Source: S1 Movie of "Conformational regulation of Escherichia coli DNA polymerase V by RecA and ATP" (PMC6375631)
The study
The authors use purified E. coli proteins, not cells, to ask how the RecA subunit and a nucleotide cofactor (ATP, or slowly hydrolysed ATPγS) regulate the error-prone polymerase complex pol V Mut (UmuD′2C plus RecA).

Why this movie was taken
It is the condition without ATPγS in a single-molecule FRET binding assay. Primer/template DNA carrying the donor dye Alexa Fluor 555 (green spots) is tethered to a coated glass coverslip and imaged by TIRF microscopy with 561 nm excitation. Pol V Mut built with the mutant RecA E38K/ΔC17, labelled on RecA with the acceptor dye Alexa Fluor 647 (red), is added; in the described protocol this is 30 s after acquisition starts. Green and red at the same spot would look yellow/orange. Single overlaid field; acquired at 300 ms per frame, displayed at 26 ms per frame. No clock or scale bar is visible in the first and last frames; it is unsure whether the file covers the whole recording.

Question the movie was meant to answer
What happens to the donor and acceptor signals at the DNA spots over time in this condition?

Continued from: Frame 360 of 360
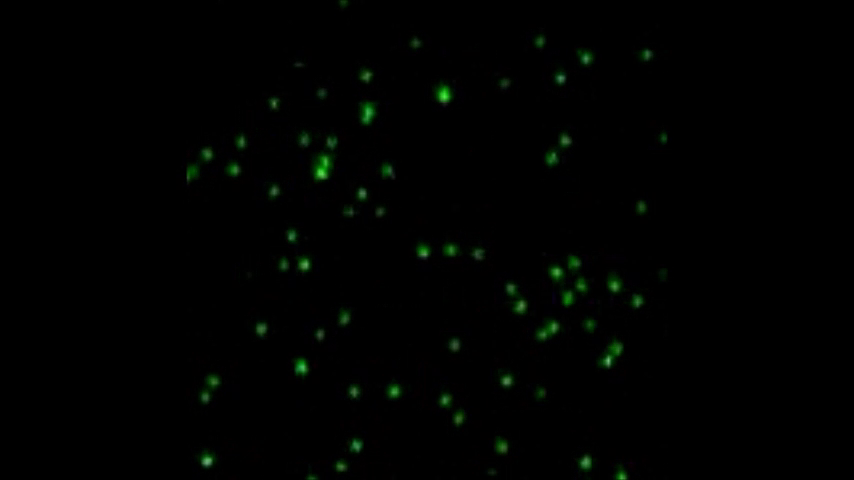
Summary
Pol V Mut copies damaged DNA using UmuD′2C activated by a RecA subunit. Earlier biochemistry showed that stable DNA binding needs bound ATP or ATPγS; with the same RecA mutant, the ATPγS complex held DNA for at least 4 min, while the ATP complex let go at about 0.05 per second (PMC4001326). Here RecA E38K/ΔC17 carries Alexa Fluor 647, so binding close to the Alexa Fluor 555 on tethered DNA should dim the donor and raise the acceptor there.

The DNA sat unbound until about 12 s (nominal times, 300 ms per frame). From about 12 to 13.5 s the field shifted and blurred, probably from injection, and the on-screen label marks pol V Mut as added at about 13.5 s. The DNA stayed attached.

Afterwards most donors remained lit. Acceptor haze, probably labelled RecA near the glass, became visible from about 30 s, rose steeply around 40 s, stayed high from about 46 to 60 s, then fell and was almost gone by 90 s. Donors disappeared in abrupt steps without acceptor replacing them; about a third of those lit after addition were dark by 108 s. Photobleaching or DNA loss explains this better than binding.

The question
Without ATPγS, DNA spots showed no lasting acceptor signal paired with donor loss. Most donors stayed lit, while others failed singly. The acceptor tint of the DNA spots rose and fell together with the haze, was stronger where the haze was denser, and left the donors steady, so it is mostly background. The only compact, bright acceptor spot lay off the DNA and lasted about 2 s (near frame 180).

The paper's ATPγS runs show what binding looks like. With ATPγS-activated pol V Mut (S3 Movie), about 30 DNA sites switch abruptly: the donor falls almost to zero as a strong acceptor signal rises, usually for several seconds. In S2 Movie, about 20 sites do so, nearly all after ATPγS is added. The same search finds none in this movie. The movie therefore answers clearly against widespread or lasting FRET-detectable binding without ATPγS, but not against very brief, weak or dark binding. Frames 121 to 232 are the best test, because labelled RecA is visible then. The runs are different fields with different labelled-protein backgrounds, so exact binding rates should not be compared.

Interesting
1. Acceptor haze rose and then fell. RecA or its complex may stick weakly to the coated glass and then leave, or its dye may bleach. A similar haze passes through S3 Movie, so it does not depend on ATPγS being absent. I am confident of the rise and fall, not of the cause. Direct 640 nm excitation, varied laser power, fresh protein midway and a DNA-free surface would separate these.

2. Two DNAs, one near the lower-left corner and one in the lower-central field, kept an acceptor tint after the haze around them had thinned, then lost it (frames 273–297 and 273–333). This could be weak or distant RecA contact without nucleotide. Confidence is low: one donor rose only about 15% and the other not at all, far from the near-complete donor loss seen with ATPγS. Unblended traces with alternating excitation, compared with no-protein and unlabelled-protein runs, would test it.

3. Bright donors appeared where no DNA had been lit, some for one to a few exposures and one for about 20 s (frames 157–225), nearly twice as bright as a typical lone DNA. Loose labelled DNA touching the glass is my first guess. In S3 Movie anchored donors also become about twice as bright around binding events, perhaps because protein near a cyanine-type dye can enhance its emission, so dark pol V Mut on such DNA is a less likely alternative. Other donors vanished for 4 to 6 s and returned, probably long dye blinks. A DNA-only movie, plus a second dye marking DNA position, would distinguish these.

